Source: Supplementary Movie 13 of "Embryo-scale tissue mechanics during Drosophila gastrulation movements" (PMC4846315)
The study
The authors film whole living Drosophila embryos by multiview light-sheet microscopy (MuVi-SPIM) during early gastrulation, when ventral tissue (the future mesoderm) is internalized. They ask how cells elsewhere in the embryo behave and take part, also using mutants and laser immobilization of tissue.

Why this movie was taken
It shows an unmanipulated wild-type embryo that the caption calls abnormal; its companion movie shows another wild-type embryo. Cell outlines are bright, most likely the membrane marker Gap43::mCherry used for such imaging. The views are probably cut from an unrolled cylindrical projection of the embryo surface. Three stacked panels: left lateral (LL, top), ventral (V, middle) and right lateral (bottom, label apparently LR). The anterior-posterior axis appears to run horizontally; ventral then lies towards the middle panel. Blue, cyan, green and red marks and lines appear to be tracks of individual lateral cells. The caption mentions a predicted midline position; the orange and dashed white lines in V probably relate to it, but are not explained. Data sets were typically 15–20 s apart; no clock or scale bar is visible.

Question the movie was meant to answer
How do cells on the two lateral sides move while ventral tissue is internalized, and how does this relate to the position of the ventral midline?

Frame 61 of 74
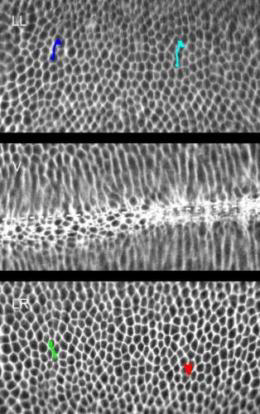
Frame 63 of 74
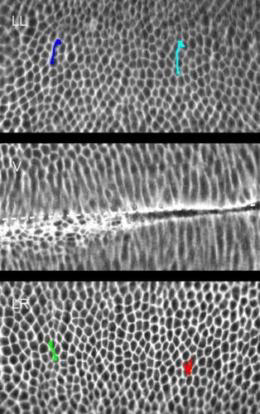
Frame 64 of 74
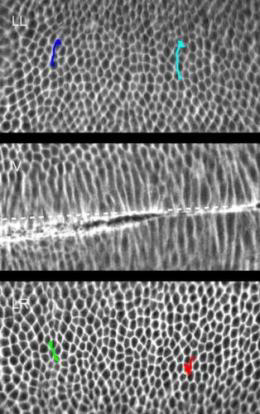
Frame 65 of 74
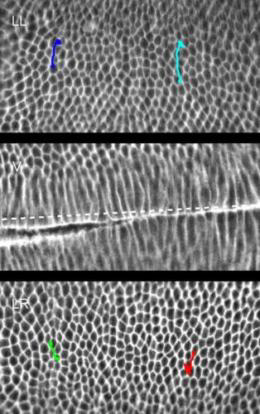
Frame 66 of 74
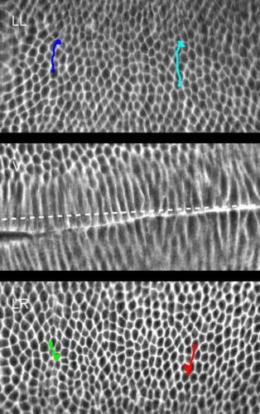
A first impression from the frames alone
The seam bends at a discrete kink close to the boundary between early-folding and late-folding mesoderm. The final seam is not a smooth curve. It follows the predicted midline near the fan and then departs along a nearly straight oblique line. The bend lies close to where the dense band ended in frame 61 and where the sealed part ended in frame 64. The misplacement may thus belong to a separate mechanical domain that buckled later from an already shifted strip, with the first sealed stretch pinning the seam. This link between timing domain and seam geometry is not in the notes.

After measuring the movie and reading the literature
Bent fly furrow seam; cause of bend open
In one fly embryo the ventral seam bends about where folding changes from nearly simultaneous to progressively later, but folding shows no step there, no other embryo reproduced the pairing, and unequal flank movement accounts for the overall sideways shift and not for the bend.

Against first. My initial reading, that the bend mirrors how unequally the two flanks move along the body, failed its test. In this embryo half the left-right difference follows the seam's overall tilt (r=0.94) but not its bend: with the linear trend removed the correlation is -0.65. In Movie 12 a similar gradient, of opposite sign, accompanies a straight seam. In Movie 10 the imbalance peaks about 35 px from the seam's vertex. The decisive test of the first reader's idea, delaying one stretch of furrow, cannot be run here.

What is seen. When the future mesoderm folds in, the flanks meet in a ventral seam. Here the seam stays near the predicted midline on the right and slants away on the left, bending at x=162-184 px in 6 of 6 fitted frames. The bend is in the raw images, but a cubic fits almost as well, so 'discrete' is not shown.

Timing. The slit passes as a continuous front, nearly simultaneous right of about x=180 and progressively later to the left; a step fits worse. The bend and this timing knee are near each other, and detrended timing still correlates with the seam (r=0.65-0.75, neighbouring positions not independent). That favours a weaker form of the first reader's observation, in one embryo. It repeated in 0 of 2 testable movies. In Movie 1 the mild bend lies inside the early-folding stretch; in Movie 10 timing does not track the seam (detrended r=0.06), although the bend briefly sits near the closing point.

What is inferred. The right flank moved only 6 px towards ventral at the left end but about 54 px by x=146; the strip was already tilted before folding. In Movie 10 the seam moves towards the laser-fixed side. Unequal flank movement therefore probably produced the overall displacement. The cause of the bend itself, including pinning by the first sealed stretch or a right flank that both delays folding and shifts the seam, is untested.

Known work. The source paper reports that unequal flank movement shifts the furrow, cites this movie, and plots one midline value per embryo. A propagating furrow is normal (PMC9187723), and ectoderm disruption delays folding (PMC9081377). What is left is a coincidence of two soft knees in a single embryo.

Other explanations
1. Separate late-folding domain, seam pinned by the first sealed stretch. For: bend and timing knee nearly coincide; in Movie 10 frames 36-48 the bend sits near the sealed/open boundary. Against: no step; 0 of 2 repeats. In Movie 1 folding spreads over about 20 frames (slit x=110-215 at frame 60, x=286 at frame 78), yet its mild bend (slope 0.14 to about 0.05) lies at x=165-169 inside the early stretch. Movie 10 timing against seam: r=-0.44, detrended 0.06. Probability 0.15. Decisive test, delaying one stretch in an otherwise normal embryo, cannot be run here.
2. Common cause: a poorly moving right flank both delays folding and shifts the seam. For: Movie 10 closes late beside the fixation. Against: the flank profile does not carry the bend. 0.3, not separable from 1.
3. Embryo roll or projection. For: a near-uniform half-difference of about 6 px in frames 30-50. Against: roll cannot bend a seam. Sole cause 0.08.
4. Kink drawn by the annotation. Rejected: raw frames 66-73 bend too.

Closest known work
PMC4846315 (source, opened in passages and figures) is nearest. Same: unequal flank movement shifts the furrow, including in this movie. Differs: one midline value per embryo, no bend or timing.
PMC9187723 (opened, passages). Same: folding starts mid-embryo and propagates to the poles though myosin and constriction are uniform, so a moving front is normal. Differs: no sideways bend in the passages read.
PMC9081377 (opened, passages). Same: disrupting lateral ectoderm delays furrowing at the transition. Differs: no sideways bend in the passages read.
PMC5440693 (opened, passages): tissue geometry orients tension; no bent seam in the passages read.
Left as new: in one embryo, the bend lies near the end of the simultaneous-folding stretch.

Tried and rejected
My own claim that the flank imbalance profile explains the bend: rejected by checks (main detrended r=-0.65; Movie 12 gradient with straight seam; Movie 10 peaks about 35 px apart). Step model of folding time rejected. First seam trace clung to the dashed line, replaced by gap columns right of x=125. Softplus width fit stayed at zero width, unused. First Movie 1 seam trace hit non-seam pixels, redone. Flank tracks next to the seam had match scores down to 0.58, unused. Movie 12 shows no clear slit; strip brightness peaks at frames 31-34 across the field, with the drawn line contaminating it. Two Movie 12 edge positions (-24, -25 px) rest on tracks at the image edge and are left out of the quoted range (kept in r).

